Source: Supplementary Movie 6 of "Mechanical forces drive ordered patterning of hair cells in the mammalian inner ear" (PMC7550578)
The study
The authors film pieces of embryonic mouse cochlea kept alive in culture, and use computer models, to ask how hair cells and supporting cells of the organ of Corti come to be arranged as they are.

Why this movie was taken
It is a close-up of a small group of cells in an untreated explant, taken from an E17.5 embryo according to the text. The mouse expresses ZO1-EGFP (green), a tight junction marker that outlines each cell at the apical surface. In their movies the authors call more convex cells apparent hair cells and more concave cells apparent supporting cells. Live confocal (Airyscan) stacks, 1 µm apart, are projected to one plane. The red dot was added by the authors to mark a cell of interest. Single panel; 9 frames, with a printed clock (h:m) from -00:15 to 01:45, so about 15 min apart if evenly spaced. The scale bar's length is not given in the text for this movie.

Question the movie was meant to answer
How do the marked cell's apical outline and its contacts with its neighbours behave over time?

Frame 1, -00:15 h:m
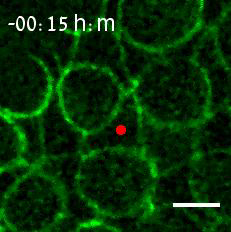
This is the apical surface of the embryonic organ of Corti, where hair cells and supporting cells form one sealed sheet. ZO1-EGFP reports the tight junctions, which sit beside the adherens junctions and actomyosin belt that set each cell's outline. In the mature organ, supporting cells separate hair cells in a regular mosaic, and Notch signalling is known to help assign the two fates. At E17.5 the fates are largely set, but the arrangement is still being refined. The film asks whether a cell can change its contacts, or even its apical area, within an intact epithelium.

The apparent hair cells now have rounded, convex outlines, consistent with high tension around their perimeters, higher internal pressure, or both. The supporting cells fill the spaces between them and take on inward-curving sides. The marked cell fits that second class: it is wedged among three rounded cells, its border bows inward along the one above and the one below, and it narrows to a tip at a ZO1-rich spot where two of them come close. Short, fairly straight junctions link it to neighbouring supporting cells on either side of the lower hair cell. Its outline is still closed and its apex open, so this is the baseline; one frame cannot show which contacts are changing.

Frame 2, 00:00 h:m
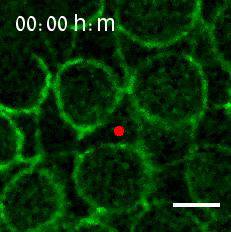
The marked supporting cell keeps an open apex and the same neighbours over these 15 minutes, but its junctions are being remodelled locally. At its narrow tip, the ZO1-rich knot between the two upper hair cells has become a V and sits slightly closer to the cell body, even allowing for the small drift of the whole group. The supporting cell above therefore reaches a little further into the cleft. This may be the start of a withdrawal of the tip, but one interval cannot separate that from fluctuation.

The two side junctions to neighbouring supporting cells are fainter, while ZO1 forms a broader wedge where one of them meets the upper hair cell. Junction material may be redistributing towards that vertex; these borders could also have tilted or moved in depth, so fading alone does not show lost contact. The hair cells stay rounded and the marked cell's sides still bow inward, so the pattern of convex and concave outlines is holding.

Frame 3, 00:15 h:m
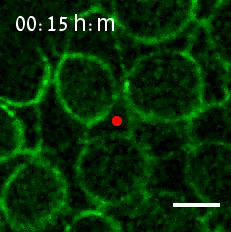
The marked supporting cell's apex is constricting: its traced area falls by roughly 40% in these 15 minutes, the first change well beyond tracing error. The corners where it meets its neighbours on either side have moved towards each other, so the side junctions are about three quarters as far apart as before. The lower hair cell has closed on the upper right one, their gap narrowing by about a quarter, while the gap to the upper left one hardly changes. The cell's contacts with the hair cells are shortening, as expected if its apical actomyosin contracts, though pressure from the rounded hair cells could also squeeze it; ZO1 alone cannot separate the two.

The ZO1 wedge on the upper left hair cell has tightened into a point, and a thin junction now runs from there to the lower hair cell. This contact with the neighbouring supporting cell thus persists, so its earlier fading was not a loss. The pointed corner suggests that the junction is pulling on the hair cell.

At the tip, the ZO1 knot has separated into two facing hair cell borders with a narrow gap. No clear junction crosses it, so the earlier hint of tip withdrawal remains unconfirmed.

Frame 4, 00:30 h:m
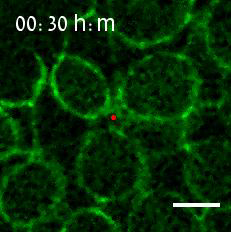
The marked supporting cell keeps constricting its apex: what remains has at most about half the area of 15 minutes ago, and probably less, as a small patch where the three hair cells come closest. The loss is at least as steep as in the last interval as a fraction, though not clearly faster in absolute terms, because the patch's border towards the junction that ran from the ZO1 point to the lower hair cell is now too faint to trace. The supporting cell on that side may already be occupying vacated space, so the sheet probably remains sealed as contacts are exchanged.

ZO1 crowds around the patch and into the cleft above it, as expected if a shrinking perimeter concentrates junction material, although tilted borders could add to this. The tip has probably withdrawn too.

The upper left hair cell has become an oval pointing at the patch, with a corner beside it. It has narrowed across that direction, losing about a fifth of its area, and has not lengthened, so its shape is not good evidence for inward pulling; sideways pressure or a tilt of its surface would do the same. The gap between the lower and upper right hair cells has shrunk by a third since 00:00, so hair cells are moving in as the apex closes. The apex still looks open, so this is shrinkage, not yet loss from the surface.

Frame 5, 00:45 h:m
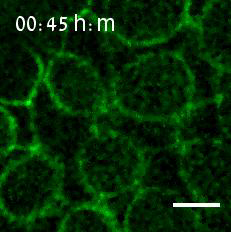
The marked supporting cell has nearly, and perhaps completely, lost its apical surface. Its small patch is no longer clear and the authors no longer mark it, but a faint outline can still be suspected: a short junction dropping from the upper left hair cell to the lower one, a weaker ZO1 border opposite it, and a slightly darker space between them. If that space is the remaining apex, it has under a fifth of the starting area, and the two side junctions have come to about a third of their first separation. The likeliest process is delamination, in which the cell withdraws its apex while neighbours join over it. ZO1 cannot show whether the body survives below the surface, and dimmer junctions in this frame make the outline uncertain.

ZO1 otherwise sits in separate clumps at the near corners of the two upper hair cells and above the lower hair cell, probably remnants of the shrunken perimeter. The three hair cells have not merged their borders: a gap remains above the lower one, filled by the remnant or the flanking supporting cells, which keeps hair cells apart.

The lower hair cell's outline is smaller too, by about 15% in this interval. It may be deformed by the closure, or its surface may be tilting or changing depth as the signal dims.

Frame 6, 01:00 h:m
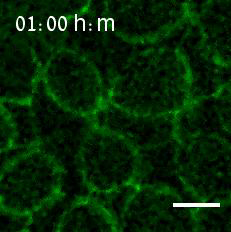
The marked supporting cell probably still holds a tiny apex at the surface. A small dark pocket lies between the upper left and lower hair cells, closed on all sides by ZO1: a strong strand on one side, a fainter border opposite, and hair cell borders above and below. It occupies about a tenth of the starting apex area, and its two sides continue the approach of the side junctions that has run since 00:15. A chance gap in one neighbour's surface is possible but less likely. The remnant no longer reaches the upper right hair cell, so that contact has probably been lost before those with the other two. The broad apex has not reopened, which argues against a brief pulse of constriction.

The ZO1 clumps beside it now form a more continuous strand from the corner of the upper left hair cell to the top of the lower one, whose upper border is also easier to trace. This is probably the junction with the supporting cell on that side, which has persisted and moved inward.

The lower hair cell narrows toward the strand and is again smaller, by about a tenth, suggesting that the short junction remains under tension, although dim, tilted borders could exaggerate it. The hair cells are otherwise still rounded, so the rearrangement stays local.

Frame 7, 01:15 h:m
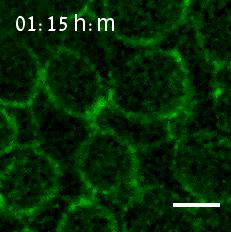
The flanking supporting cells now appear to meet along a single seam where the marked cell used to be, so its apex has very probably just closed. The fainter border of the tiny pocket can no longer be resolved, and diffuse ZO1 fills its place beside the strand. This is what a last remnant would leave as its two side junctions come together, and it fits the steady approach of those junctions over the past hour. The diffuse signal could be junction material sinking with the withdrawing apex, though a tilted border would look similar.

ZO1 has gathered into a thick, bright band along the lower corner of the upper left hair cell, continuing as a short strand to the top of the lower one. This probably reflects junction material packed into a short new contact, though overlapping tilted borders could also brighten it. The hair cells still do not share an obvious long border, so supporting cells keep them apart.

Farther away, the upper right hair cell stays rounded while its links to outer neighbours shift or fade. These may be ordinary fluctuations or changes in depth, and cannot be tied to the closure.

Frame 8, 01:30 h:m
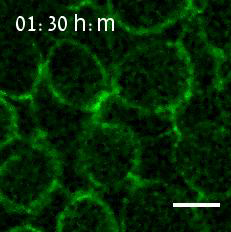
The new junctions at the closure site are holding. No ZO1 outline has reopened there, an hour after the shrunken apex was last clearly seen at 00:30 and half an hour after its tiny remnant. This persistence fits lasting removal from the surface, probably by delamination, better than a contraction pulse, although ZO1 cannot show what became of the cell body.

The thick ZO1 band on the upper left hair cell is brighter and now runs continuously to the near corner of the upper right one, closing the small break seen 15 minutes ago. The supporting cell above therefore probably ends in a narrow tip at this junction, while the flanking cell on the upper right hair cell's side lies against the band. A short strand still reaches the lower hair cell, so the three hair cells remain separated by supporting cells.

The upper right hair cell's outer link to its neighbours is again continuous and forms a clear corner, so its earlier fading was probably fluctuation. The lower hair cell's dimmer sides may likewise reflect depth.

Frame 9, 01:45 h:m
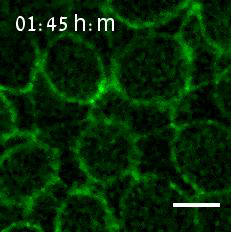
The flanking supporting cells keep the closure site sealed through this last interval. No outline of the marked cell has reappeared, 75 minutes after its shrunken apex was last clearly seen and 45 minutes after its tiny remnant, so lasting removal from the surface, probably by delamination, remains the best reading. The fate of the cell body, dying or surviving below, is still unknown.

The short strand from the upper left hair cell to the lower one persists but is dimmer, while ZO1 stays densest where the two upper hair cells approach. There the band now forms an arch over the tip of one flanking cell, with the narrow end of the supporting cell above still reaching down between the hair cells. Supporting cells thus still keep all three hair cells apart.

Rounded outlines, including one at the lower right, are clearer across the field, probably because the imaged depth changed. The mosaic appears to lose one supporting cell apex without losing its convex-concave pattern.

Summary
The organ of Corti surface is one sealed sheet. Rounded hair cells are held apart by supporting cells with inward-curving sides, and ZO1-EGFP outlines every apex. Actomyosin beside these junctions is known to set apical shape, but it is not labelled here.

At -00:15 the marked supporting cell had an open apex wedged among three hair cells, with a narrow tip between the upper two. Its ZO1 pattern changed locally at 00:00. By 00:15 the apex had lost nearly half its starting area, and at 00:30 it was a small patch ringed by ZO1. At 00:45 its outline was barely traceable, and at 01:00 a tiny closed pocket, about a tenth of the starting area, was probably the last of it.

By 01:15 the pocket had closed into a single seam, and ZO1 had gathered into a thick band with a short strand, probably new contacts between flanking supporting cells. No apex reopened by 01:45, and the surrounding mosaic kept its general arrangement. The marked cell probably delaminated, shrinking its apex while its neighbours kept the sheet sealed.

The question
The marked cell's outline shrinks from a broad wedge to a small patch and then disappears. Its two side junctions approach each other from 00:15 and appear to merge by 01:15, bringing the flanking supporting cells together. Its contacts with the hair cells shorten, and that with the upper right one is probably lost first, by 01:00. The movie answers clearly for the loss of the broad apex by 00:45 with no reopening, but less so for the moment of final closure, because junctions are dim from 00:45 to 01:15 and the last outline is only a little above noise. A remnant below resolution cannot be excluded. ZO1 shows neither the cell body nor its fate, so delamination is an inference, and death and survival below the surface both remain possible.

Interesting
1. ZO1 stays dense between the upper hair cells through the last half hour (01:15 to 01:45), after the outline closed. The new junction may be reinforced or under tension. The accumulation is clear, its cause is not, and overlapping borders could contribute. Laser cuts and myosin II imaging would test this.

2. Both hair cells facing the closing apex change shape. The lower one narrows by roughly a quarter and loses about a third of its outlined area by 01:00, then stays small. The upper left one narrows to about three quarters of its area at 00:30, without lengthening, and has almost recovered by 01:45. A hair cell in another untreated explant from this study mostly varied by only a few per cent, so this is more than routine fluctuation. Closure may deform the neighbours, but confidence is moderate because tilt or depth could mimic it. Three-dimensional segmentation of many events would tell.

3. Hair cells move in as the apex closes: the gap between the lower and upper right ones shrinks by about a third from 00:00 to 00:30 and stays narrow, while the two upper ones approach only slightly. In the embryonic organ of Corti, supporting cells likewise seal the sites of lost hair cells without enlarging their apices, and the surface narrows (PMC5602105). Yet a gap still separates all three at 01:45. Nectin-1 on hair cells and nectin-3 on supporting cells favour contact between unlike cells, and hair cells attach to each other when either is missing (PMC9773838). Separation is fairly secure, the mechanism here is a guess. Filming supporting cell loss in nectin mutants would test it.

